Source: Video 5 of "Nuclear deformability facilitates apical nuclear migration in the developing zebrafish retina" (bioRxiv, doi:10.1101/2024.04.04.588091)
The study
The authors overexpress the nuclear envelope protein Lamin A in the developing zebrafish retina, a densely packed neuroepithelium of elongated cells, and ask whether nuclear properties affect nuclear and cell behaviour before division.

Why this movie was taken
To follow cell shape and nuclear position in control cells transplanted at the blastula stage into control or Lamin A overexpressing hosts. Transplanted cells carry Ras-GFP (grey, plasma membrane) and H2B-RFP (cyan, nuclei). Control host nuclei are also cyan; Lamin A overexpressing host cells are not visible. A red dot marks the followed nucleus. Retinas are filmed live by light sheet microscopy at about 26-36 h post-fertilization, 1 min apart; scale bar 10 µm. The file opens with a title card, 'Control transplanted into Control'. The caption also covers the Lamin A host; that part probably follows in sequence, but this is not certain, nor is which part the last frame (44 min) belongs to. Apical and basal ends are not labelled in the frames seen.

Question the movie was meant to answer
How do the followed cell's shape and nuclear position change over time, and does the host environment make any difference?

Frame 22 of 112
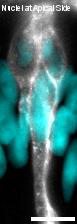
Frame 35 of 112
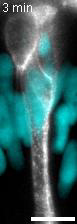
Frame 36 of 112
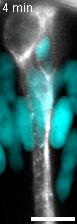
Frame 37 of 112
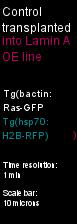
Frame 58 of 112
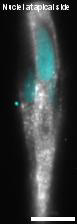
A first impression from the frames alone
Control cell rounds about 30 min after the arrival label among Lamin A host cells, against within 4 min in the control host. Seen: on the same label-defined clock, the control-host cell is nearly circular by 4 min. The Lamin A-host cell is slender with smooth H2B-RFP at 29 min and swelling by 31 min. Both donors are control cells, so a repeatable difference would mean that neighbours, not the cell's own lamina, influence mitotic entry. Inference: crowding by less deformable nuclei could delay the cell shape or nuclear position that permits entry. Limits: one cell each, no red dot seen, and the label may mark different distances from the surface.

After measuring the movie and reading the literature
Late rounding beside Lamin A cells, already published
In one filmed pair, a normal retinal cell among Lamin A-overproducing neighbours rounded up for division about 30 minutes after its nucleus was labelled as having arrived, against about 1 minute for a cell among normal neighbours; the source paper itself reports and plots this difference.

Before dividing, a retinal neuroepithelial cell brings its nucleus to the apical surface and rounds up there. The first reader noticed that a control cell placed among Lamin A-overexpressing neighbours rounded about 30 min after the 'nuclei at apical side' label, while one among control neighbours rounded within 4 min. 

The cause cannot be tested in these files: neighbour stiffness and local crowding are not measured, host nuclei are invisible in the Lamin A clip, and there is one cell per host. 

The timing itself holds, in 1 of 1 cell per host. In the Lamin A host the donor group is 7.3-8.0 µm wide at nuclear level from 17 to 29 min, then 8.8 µm at 30 min and 10.6 µm at 34 min; chromatin turns patchy at about the same time. In the control host the cell already bulges at the label and is rounding in the next image. Control stamps run a minute late: the frame stamped 1 min repeats the label frame, and Fig. 5C calls it 0 min. Fig. 5C-D marks the same two cells. 

This is the paper's own result. The text gives 5.75 ± 6.29 against 27 ± 6.93 min, plotted in Fig. 5G. Rounding data are thin, about four cells against three, P = 0.0571 for the direct transplant comparison. Envelope breakdown is better supported (Fig. 5F, P = 0.0027), and Video 4 agrees in one cell per host: PCNA diffuse by 5 against about 34 min. 

One caution concerns the clock. At the label the nuclear centre lies about 10.3 µm from the authors' line in the Lamin A host and about 7.7 µm in the control; the former reaches 6 µm at 21 min and 4 µm at 25 min, and rounding follows at 30 min. Scored by centre, as in Methods, the remaining wait is roughly 9 min. But several measurements oppose reading the delay this way. At the one shared threshold the apical edge was closer in the Lamin A host (3.6 against 5.5 µm). One of two deeper donor nuclei also moved about 4 µm apically, so local tissue movement is not excluded. In Video 4 there is no clear approach during about the last 17 min before PCNA loss (poorly separated nuclei). Channels are mismatched around 12-15 min. 

The nearest outside work opened, PMC7615048, already links crowding to slower apical-ward movement and longer G2 in the fly wing disc. The finding is real but published, so it scores low; only the scoring of arrival remains open.

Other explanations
1. Unfinished arrival: part of the 30 min is the last stretch of migration. For: in 1 of 1 Lamin A-host cell the centre moved from about 10.3 to 4 µm after the label and passes the control's 7.7 µm stably at 21 min, about 9 min before rounding. Against: by apical edge it was as close as or closer than the control at the label; centre came within about 1 µm of the control's by 11-13 min; 1 of 2 deeper donor nuclei advanced about 4 µm as well; in Video 4 the merged donor signal approaches only to about 17 min (centre 12.1 to 8.2 µm from crop top) and the right-hand nucleus then shows no further approach up to PCNA loss at about 34 min (nuclei poorly separated). As a substantial part in this clip: about 40%. 
2. Label placed at different depths and no host effect at all. Against: longer G2 in this host (Fig. S5E, P < 0.001), Video 4, Fig. 5F. About 8%. 
3. Heat-shock, stage or donor G2 age differing between hosts; protocol shared but not matched per cell; G2 onset unseen because this clip has H2B, not PCNA. About 10%. 
4. Contact with other donor cells: the Lamin A-host cell has two control donor nuclei just below it, so its neighbours are not all Lamin A cells. Effect untested. 
5. Cell swap at the faulty frame 80: Fig. 5D marks the same apical nucleus through 35 min. About 3%.

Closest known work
Nearest: source preprint 10.1101/2024.04.04.588091 (opened): same cells, comparison and conclusion; nothing in the finding is left as new. PMC7615048 (opened in passages): fly wing disc, modelling and imaging; crowding slows apical-ward G2 movement and lengthens G2; no Lamin A, transplants or rounding clock. PMC7342018 (opened in passages): wing disc cell density changes mitotic nuclear dynamics and rounding; no cell-in-host test. PMC10609122 (opened in passages): vinculin loss in chick neural tube slows apical migration and arrests G2; acts in the moving cells. PMC7538155 and PMC4696517: abstracts only; crowding in zebrafish retina, and rounding against confinement in MDCK cells; neither abstract reports a delay set by neighbours. What is left beyond these: only the question of how arrival was scored.

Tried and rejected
Frozen frames as the cause: the control clock is 1 min late, far too little. Drift: I first took both deeper donor nuclei as still; rechecking a check, only the left one is, so drift or local movement is only partly excluded. Simple threshold merged nuclei; replaced by watershed with four thresholds. H2B variation as a number did not mark prophase. H2B nearly vanishes in the control cell from frame 34, so it cannot time envelope breakdown. Tracking in Video 4 could not separate the two donor nuclei well. Red dots: none in the image frames.

